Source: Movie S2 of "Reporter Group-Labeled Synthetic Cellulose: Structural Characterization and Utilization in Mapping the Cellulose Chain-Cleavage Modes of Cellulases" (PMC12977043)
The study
The authors use an enzyme to make short cellulose chains (about 4–10 glucose units) carrying a p-nitrophenyl (pNP) label at the reducing end. The chains self-assemble into crystalline sheets, used as a solid substrate to study cellulose-degrading enzymes.

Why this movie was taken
It is part of the real-time atomic force microscopy (AFM) of cellulose-pNP with the purified Trichoderma reesei cellobiohydrolase TrCel7A. There are no cells and no fluorescent markers. Material dried on mica is imaged in tapping mode in acetate buffer, pH 5.0; reference images were taken before enzyme was added, but the frames do not mark the addition. Single panel; the false-colour scale is in volts (114 V), so probably the amplitude channel, which emphasises edges, not height. The printed clock runs from 00:00:00 to 01:17:08 (apparently h:min:s) over 63 frames. Scale bar 50 nm; the displayed image area differs between first and last frames.

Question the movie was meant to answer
Does the cellulose material change during exposure to TrCel7A, and if so, where and how?

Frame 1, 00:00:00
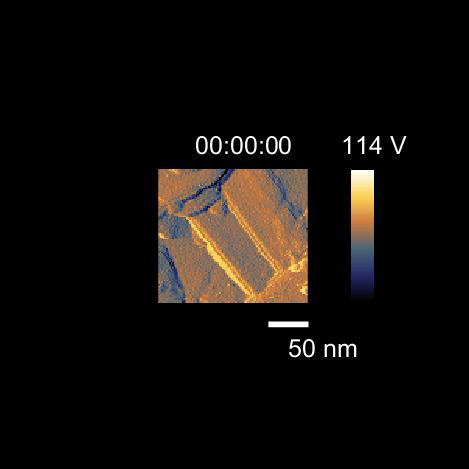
The system is a cell-free one: crystalline cellulose sheets on mica, the substrate for a secreted fungal cellulase. Each sheet self-assembles from chains of only about 4–10 glucose units, capped with pNP at the reducing end. In related enzyme-made cellulose with the same cap, such chains are thought to stand across lamellae about 3.7 nm thick, with chain ends at their faces (PMC11322998); that is probably true here. From other work, TrCel7A degrades chains from the reducing end, releasing cellobiose as it moves, with runs averaging about 39 nm on long-chain cellulose (PMC8390518). Chains this short allow only a few steps each, and the pNP cap might affect entry. The experiment asks whether sheets thin, shrink from their edges, or break up.

At clock zero the sheets are intact and overlapping, with straight, nearly parallel edges bounding a central strip roughly 50 nm wide and over 100 nm long, as expected of ordered crystals. Its two long edges deflect the tip in the same sense, which suggests stacked sheets stepping like terraces, though this apparent amplitude signal cannot give heights. Smaller, irregular pieces adjoin one end. No feature can be identified as enzyme. In a wide-field companion movie the same scan of this patch is stamped 1 h 50 min, so the printed zero is not the start of the recording; the frame is a baseline for this patch only.

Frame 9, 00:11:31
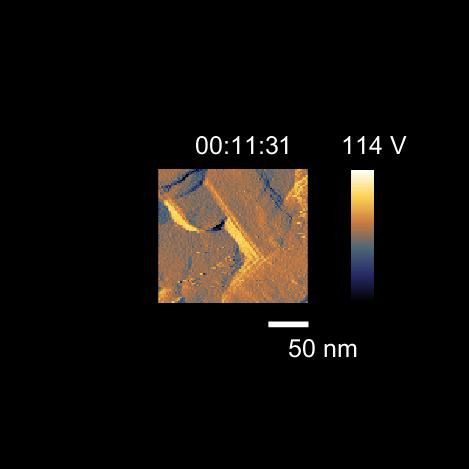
The central sheet is losing material from its side, so erosion is local rather than uniform. It is intact at 03:12. Its outer long edge roughens at 04:23, and by 05:35 that edge has broken into a step midway, nearly along a scan line, with the far half cut to roughly half its width. That strip persists until 09:09, when the near part already ends in a rounded stub, and is gone by 10:20. The stub's end deflects the tip opposite to its outer edge, as a step down to a newly exposed floor would, while the neighbouring sheet's edge gives a stronger signal there, consistent with a taller step. This supports the terrace reading.

If chains stand across the sheet, sideways retreat means removing chain after chain from the margin, not one enzyme running along it. TrCel7A probably attacks poorly packed edge chains first, and each new break exposes more. Adjoining sheets keep straight edges, so susceptibility varies. The first step's scan-line boundary and the strip's disappearance within one scan interval fit detachment of weakened pieces, helped by the tip, at least as well, and no enzyme is resolved. Between 10:20 and 11:31 the stub changes little.

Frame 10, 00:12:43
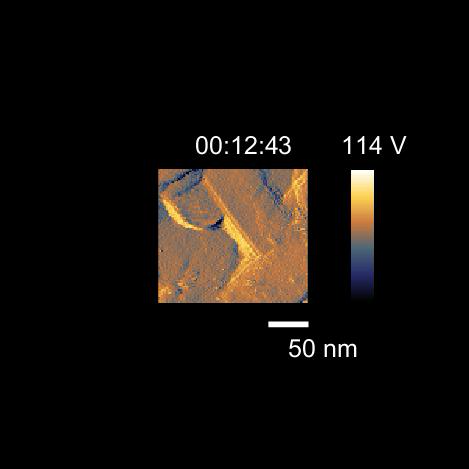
The eroded sheet is in a pause. Allowing for a few nanometres of drift shared by all the edges, its rounded stub keeps the same outline and meets its neighbour at the same point as at 11:31. Since 10:20 it has therefore lost almost nothing, although the strip beyond it disappeared within a single scan interval, about 70 seconds, before that. The neighbour's long edge, fully exposed by that loss, also stays straight.

Removal thus looks episodic, and this weakens my earlier suggestion that each new break exposes chains that are readily attacked, at least over a couple of minutes. Productive TrCel7A encounters may be rare at these margins, or the lost strip may have been unusually weak or poorly anchored and simply detached. Slow chain removal below the pixel size remains possible. Specks on the lower floor have largely gone, but they are too transient to be identified as enzyme or loosened cellulose.

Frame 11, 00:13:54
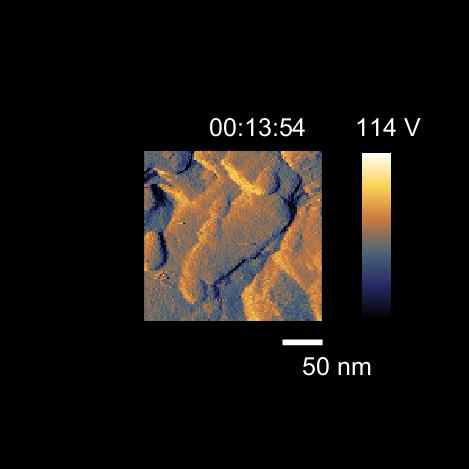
The erosion record of the first stack stops here, because the movie cuts to a different place. A companion wide-field movie of the same surface puts the new, larger area about 0.7 µm away and a little over two minutes later than the last frame, so the new pattern should not be read as digestion. The pause is therefore documented only up to 12:43.

Here a broad sheet, roughly 180 nm long, deflects the tip in opposite senses along its two long sides, as a raised plateau would, rather than one step of a terrace. A narrow crevice separates it from the sheets beside it, and smaller round-ended pieces lie nearby. Its wavy margin and blunt end could be places where TrCel7A has already removed chains, but uneven assembly or breakage on drying would look similar. The wide view shows much the same outline over the two preceding scans, so the sheet is not eroding fast as this record opens. This is a new baseline; attack would show as retreating margins or a widening crevice.

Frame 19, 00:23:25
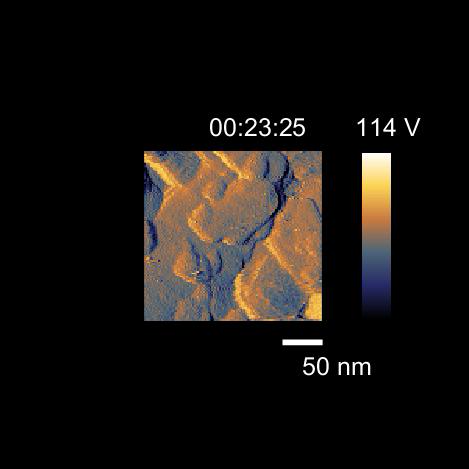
The broad sheet is eroding from its blunt end, in a fast phase followed by slow retreat. Up to 15:05 it is intact. By 17:28 a break cuts off its end, and by 18:39 a rounded front lies tens of nanometres further back, with lower floor beyond it. The front then creeps roughly 10–20 nm more by 23:25, leaving the sheet about 110–120 nm long. Its left flank and the sheets across the crevice hold their positions, so field drift does not explain the loss.

Retreat over successive scans revives my earlier idea that a break exposes attackable chains, fitting TrCel7A working at the new edge. The fast loss is harder to explain that way: if chains stand across the sheet, it means thousands in minutes, so detached fragments probably contributed. A small island survives beyond the front; a faint boundary at 13:54 suggests it was already a separate crystal. Its persistence argues against indiscriminate scraping by the tip, but only weakly, because at 22:13 its image is cut off along a scan line, a sign that the tip disturbs it.

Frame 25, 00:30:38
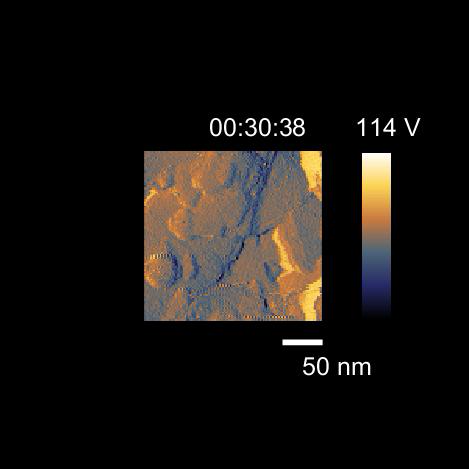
Erosion has now spread to the sheets across the crevice, which held firm until 23:25, and it takes them one at a time. The lower, rounded sheet is gone by 24:36. Its larger neighbour survives until 25:48, cut short at its lower end, and by 27:04 its outline has given way to a smoother surface with steep steps beyond. The layers on the broad sheet's other side are rearranged too, with steep new steps there at 25:48. Drift of roughly 25 nm is too small to explain this.

Streaks along scan lines at these margins between 24:36 and 25:48 suggest loose cellulose shifting under the tip. TrCel7A may weaken edges or layer contacts until whole pieces detach, though tip force alone remains possible. That further weakens my use of the island's persistence against scraping, especially as the island cannot be followed reliably here.

The broad sheet changes more gradually: its crevice-side margin separates into several steps, and its top narrows to roughly 90 nm. Layers there are probably retreating unequally. Fainter edges at 30:38 might mean thinning, but amplitude contrast cannot establish it.

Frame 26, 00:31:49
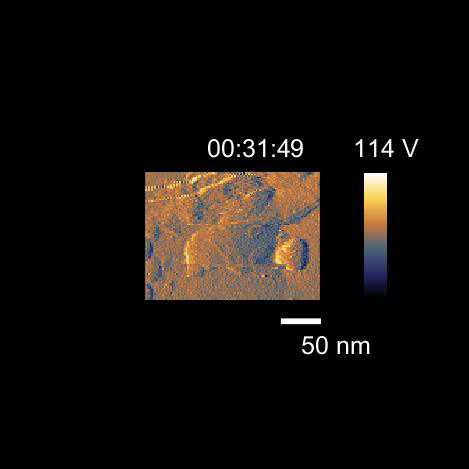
The second erosion record ends at 30:38, because the movie cuts to another place, about 0.6 µm away. The printed clock runs straight on, but the companion wide-field movie shows this scan was made roughly 47 minutes before the previous frame, so it is neither a later stage nor one interval's digestion.

In this new baseline, a sheet about 120 nm long has one rounded end with a sharp edge. Two scans earlier the wide view shows open floor and a small crystal where it now lies, so the sheet is probably a loose flake that has just slid or settled here. Toward its other end the signal shifts over some 30 nm instead of at a single step, as a flake bending over material beneath would give, though terracing or uneven assembly could too. Against this flank sits a compact piece about 40 nm across, with opposite deflections on its two sides, as a raised crystal would give. It is too large to be a single TrCel7A molecule. Smooth floor lies on one side of the sheet and patchy, streaked layers on the other; those layers may be loosely held. Gradual retreat of the rounded end would suggest attack; sudden departure would suggest displacement of the flake.

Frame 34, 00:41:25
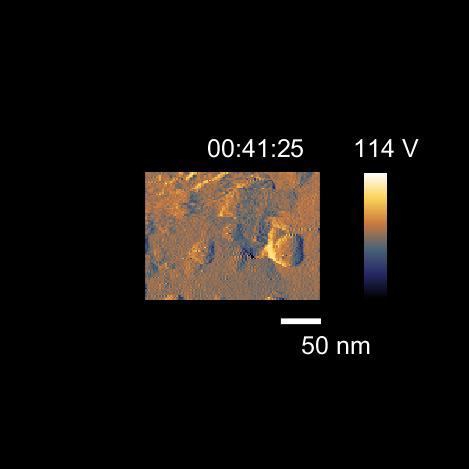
The sheet fails suddenly after minutes of apparent stability. An overlying layer whose oblique edge met the compact crystal's flank at 31:49 is gone by 33:00; the sheet itself then keeps its rounded end and its extent of roughly 115 nm until 37:51. At 39:02 its lower margin is missing below a boundary lying along a scan line, at 40:14 more has gone below another such line, and by 41:25 most of the rest has gone, leaving ragged remnants. This suggests that the sheet came apart or was pushed aside while being scanned, within seconds at each step, which is too fast for chain-by-chain digestion. TrCel7A may have loosened its layers or anchoring beforehand without visible edge retreat, but tip force alone could also do this, especially on a flake that had only recently settled.

The loss reveals a separate crystal about 30 nm across. The same crystal lay uncovered in the companion view before the sheet appeared, so it had been hidden rather than newly formed. The compact crystal survives; its flank toward the lost sheet now gives a stronger signal, as an exposed step would. The straight sides of the sheet at 31:49 also followed scan lines, so my outline of it there was incomplete.

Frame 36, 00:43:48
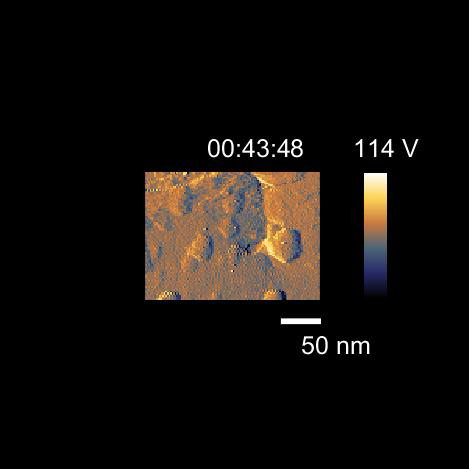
The collapse has halted, and what it left behind now holds a stable shape. A rough band about 40 nm wide still runs along the compact crystal, with a rounded far end and nearly the same outline at 42:36 and 43:48. I was probably too quick to call this only ragged remnants: it could be a surviving layer, either of the sheet or of the stack beneath it. But the tip deflects downward across it and then upward at its crystal-side edge, using the compact crystal's flanks as a guide, so it may instead be a shallow hollow. That edge's signal strengthens at 42:36 and then fades, so it gives no evidence of retreat.

Neither the compact crystal nor the smaller one exposed by the collapse shrinks measurably. TrCel7A may find few chain ends it can use on such crystals, though slow loss would be missed in two minutes. A speckled patch at the band's foot was already there in the companion view before the sheet settled, so it is a standing spot of unstable tip contact rather than cellulose loosened by the collapse. Rounded pieces at the lower border come into view as the field drifts a few nanometres, so they need not be new growth.

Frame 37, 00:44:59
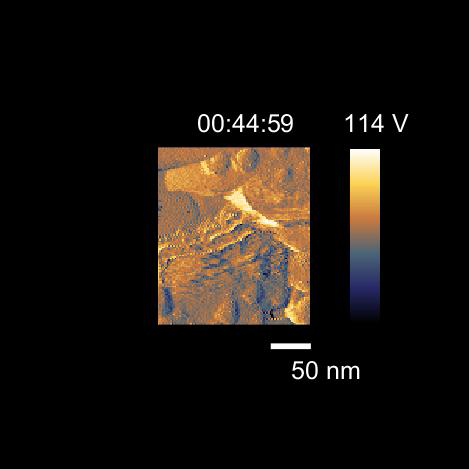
The cellulose shows no measurable loss this interval. The scan window has moved about 115 nm beyond its earlier border, but this time part of the old area remains in view. The companion wide-field movie shows that about six minutes, not one scan, separate the two views, so this is a longer pause than the printed clock implies. The dark-sided band, its straight margin beside the compact crystal and the smaller crystal exposed by the collapse all keep their relative positions. Only a corner of the compact crystal is visible, so its size can no longer be followed.

The wider view corrects my reading of the band as a round-ended feature: it continues past the old border into a larger layered region. Fine, nearly parallel ridges, roughly 10–15 nm apart, converge there on a strongly deflecting edge. They probably mark terraced or splayed sheet edges, which makes a remnant layer more plausible, though a shallow hollow remains possible. Dotted fringes suggest unstable tip contact, so not every ridge need be a real layer. If the terraces are real, they give TrCel7A many margins to attack; the wide view shows similar ridges over the preceding scans, so they are not the product of digestion in this interval.

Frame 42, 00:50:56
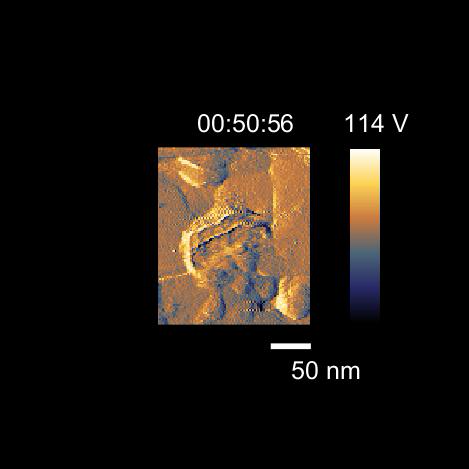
The terraced stack is eroding from one end, after an overlying sheet comes off. At 46:10 that sheet is missing beyond a boundary along a scan line, exposing complete ridges and a neighbour's straight edge. Such abrupt loss suggests layers lifting under the tip, perhaps after TrCel7A weakened their contacts. The strong edge where I said the ridges converge was therefore probably this cover's border. The ridges persist afterwards, so at least the main ones are real.

The stack then shortens. Its rounded front first shows at the field's border, where the ridges had run out of view, and then moves inward against the field's drift; the distance from front to straight neighbour falls from at least 155 nm to about 113 nm, while the opposite end and the neighbour move together. The retreat is about 20 nm by 47:22, then roughly 10–12 nm in each of the next two scans, and only about 3 nm in the last. Uncovering may have given TrCel7A access to edge chains, and a one-sided, slowing retreat fits attack there. A rim that stays strong as it moves inward also allows fragments detaching or an edge curling under the tip. The rounded remnant above also narrows.

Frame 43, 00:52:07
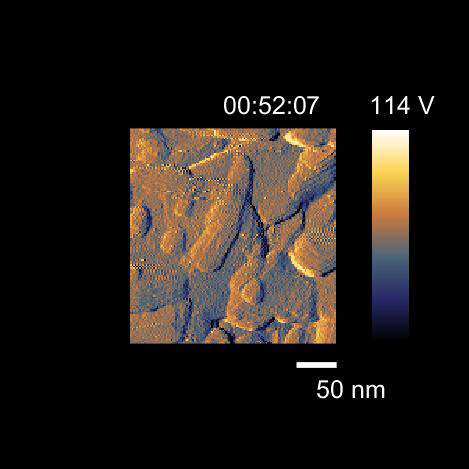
The erosion record of the terraced stack ends at 50:56, because the movie cuts to a separate area about 0.35 µm away. The companion wide-field movie shows that this scan precedes the last frame by roughly 48 minutes, so what follows is an earlier stage of the same surface, and none of the new pieces comes from the stack just seen.

This new baseline holds a dense mosaic of sheets. A tapering strip roughly 150 nm long carries a sharp edge on one flank and a diffuse one on the other. Narrow, branching boundaries beside it probably mark step edges or gaps where separate crystals meet. These could give TrCel7A access to chain ends, but similar gaps could arise from assembly or drying. A crystal about 25 nm across, too large for one enzyme molecule, appears to rest on a rounded sheet; the wide view shows a longer crystal near there a few scans before, and the small one only from the scan before this, so it may be a recent fragment. Retreat of the strip's tip or widening of the boundaries would support attack; sudden loss along a scan line would point more to tip-assisted detachment.

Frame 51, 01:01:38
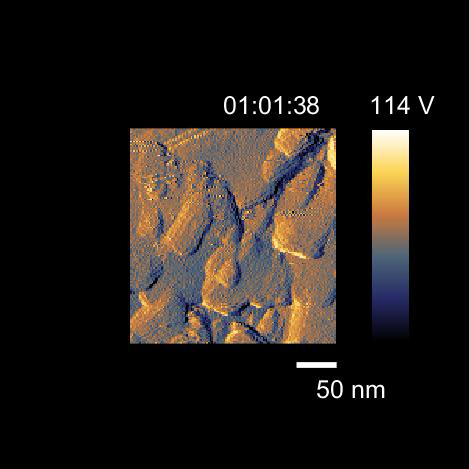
The tapering strip is eroding from its narrow end, first abruptly, then gradually. By 53:18 its tip is cut back roughly 30–35 nm to a blunt front along a scan line, so the AFM tip probably helped detach that piece. The front is rounded by 55:41, and the part behind it becomes speckled and ragged. What stays clear is the strip's broad end, about 80–85 nm long with some 65 nm of sharp flank, which holds its place once a shared drift of about 35 nm is allowed for. A break followed by progressive disorder fits TrCel7A loosening exposed edge chains, but repeated scanning could do the same.

The boundary beside the large rounded sheet broadens after 56:52, and that sheet's lower margin retreats about 10 nm between 01:00:26 and 01:01:38, becoming angular. Its neighbours barely move, so this loss is local. The small perched crystal persists, showing again that susceptibility differs between crystals. The slit in the large sheet drifted into view; it is not a new crack.

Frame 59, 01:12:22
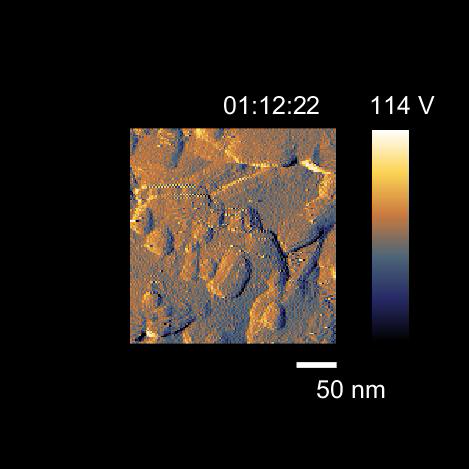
Erosion continues, at the large sheet and then again at what is left of the tapering strip. The large slit-bearing sheet loses its lower corner first: measured against the perched crystal, that margin retreats roughly 20–25 nm by 01:05:12, turns from angular to rounded, and then changes little until most of the sheet leaves view at 01:08:34. The strip's surviving broad end, now an oblong crystal, stays about 80–85 nm long until then, is nearer 70 nm at 01:10:00, and by 01:12:22 is a rounded remnant of about 60–65 nm. Its lower end holds position while its upper end, the side that broke earlier, recedes and one flank draws in several nanometres.

Renewed shortening from the broken end, after about ten minutes with little change, fits TrCel7A removing chains from an exposed margin, although small pieces detaching under the AFM tip could look the same. The ragged ground where the strip's tip used to lie barely changes, and the step of the layer beneath stays sharp. The perched crystal also persists, supporting crystal-to-crystal differences in susceptibility. Terraces beyond the strip entered view as the field moved; they are not new growth.

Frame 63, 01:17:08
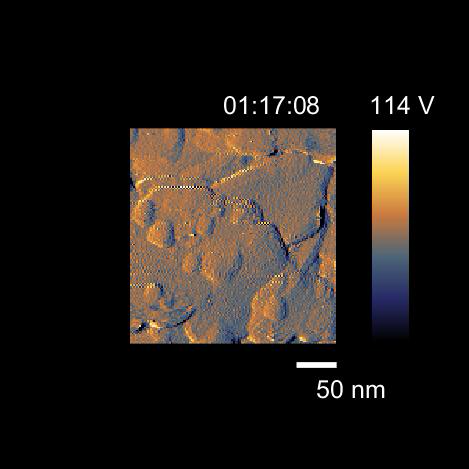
Two more crystals are lost or reduced by the final frame, in different ways. A raised piece lying over the right end of the broad sheet is still present at 01:13:34. By 01:14:45 only a patch bounded partly along scan lines remains; it shrinks at 01:15:56 and is gone by 01:17:08, uncovering the sheet's straight margin. Such stepwise removal suggests fragments detaching under the tip, perhaps after TrCel7A weakened their contacts. The sheet beneath keeps its other edges, apart from roughly 10 nm of shared drift.

The oblong remnant of the tapering strip instead fades: its flank draws in about 10 nm and weakens mainly from 01:14:45, while larger steps nearby stay visible. The perched crystal keeps its place, but its signal falls by about half over the same scans, against about a quarter for the neighbouring layer's step. Contrast is softer throughout, so part of this is imaging; both small crystals may also be thinning. If chains stand across the sheet, TrCel7A releasing cellobiose at its faces would shorten them until they dissolve.

Overall, the cellulose erodes locally and unevenly, but these frames cannot separate enzyme action from tip force.

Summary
Short pNP-capped cellulose chains form overlapping crystalline sheets, probably with the chains standing across each sheet (suggested for related cellulose, PMC11322998). From other work, TrCel7A works from reducing ends and releases cellobiose (PMC8390518), so margins and faces are its likely entry points. The enzyme itself was never resolved. The movie joins five clips from one wider recording (companion Movie S1), out of order. On that movie's clock the fifth clip comes first (1:10–1:34), then the third (1:34–1:46), the first and fourth, which overlap in time (1:50–2:01 and 1:52–1:58), and the second (2:03–2:21). The printed clock gives approximate time within a clip, but not the order of stages.

In the first clip, a straight-edged sheet lost a side strip between 03:12 and 10:20, then paused to 12:43. In the second, a broad sheet was cut back from its blunt end between 15:05 and 18:39 and crept inward to 23:25; sheets across the crevice were gone or disrupted by 27:04. In the third, a recently settled flake broke up (37:51–41:25). In the fourth, a terraced stack retreated from at least 155 to about 113 nm (46:10–50:56). In the fifth (52:07–01:17:08), a tapering strip lost its tip and its broad end later shrank and faded, and a large sheet lost a corner.

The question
The cellulose does change: sheets lose material locally, mainly from ends, margins and overlying pieces, while neighbours stay intact. The clearest gradual changes are the retreating front to 23:25, the terraced stack's retreat and the strip remnant's shortening from about 01:08:34. Gradual retreat fits TrCel7A. Losses bounded along scan lines (05:35, 39:02–40:14, 46:10, 53:18, 01:14:45) point to tip-assisted detachment. In a companion height movie, an isolated sheet kept its area within about 5% through 11 minutes before a clock restart, probably enzyme addition, and 52 minutes after it. So continued imaging, with or without enzyme, need not erode a sheet, and stacking may matter. The movie answers whether and where clearly within each clip, but how only partly: enzyme addition is unmarked, it shows no enzyme-free control, and amplitude contrast cannot measure thinning.

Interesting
1. Crystals differ in durability. The perched crystal, about 25 nm across, keeps its place while larger sheets lose parts, though its signal also weakens at the end. Better packing or fewer usable chain ends are guesses; it may itself be a recent fragment. Height-channel tracking of many crystals, with and without enzyme, would test it.

2. Loss comes in bursts and pauses, and pieces can move. The flake of the third clip lies where the wide view shows bare floor and a small crystal minutes earlier, and its departure uncovers them again. TrCel7A may weaken layer contacts until fragments detach; I am confident of the bursts, not of the enzyme's role. Comparing active TrCel7A, a catalytically impaired mutant and buffer alone, at varied tip force and scan angle, while measuring soluble products, would separate these.

3. New fronts often become rounded, and the strip's remnant fades as it shrinks. Rounding suggests scattered chain removal rather than runs along one crystal direction; fading may mean attack on faces, shortening chains until they dissolve. Rounding is fairly clear; thinning is uncertain, because contrast falls across the field then. Calibrated height time-lapse and product-length analysis would test both.

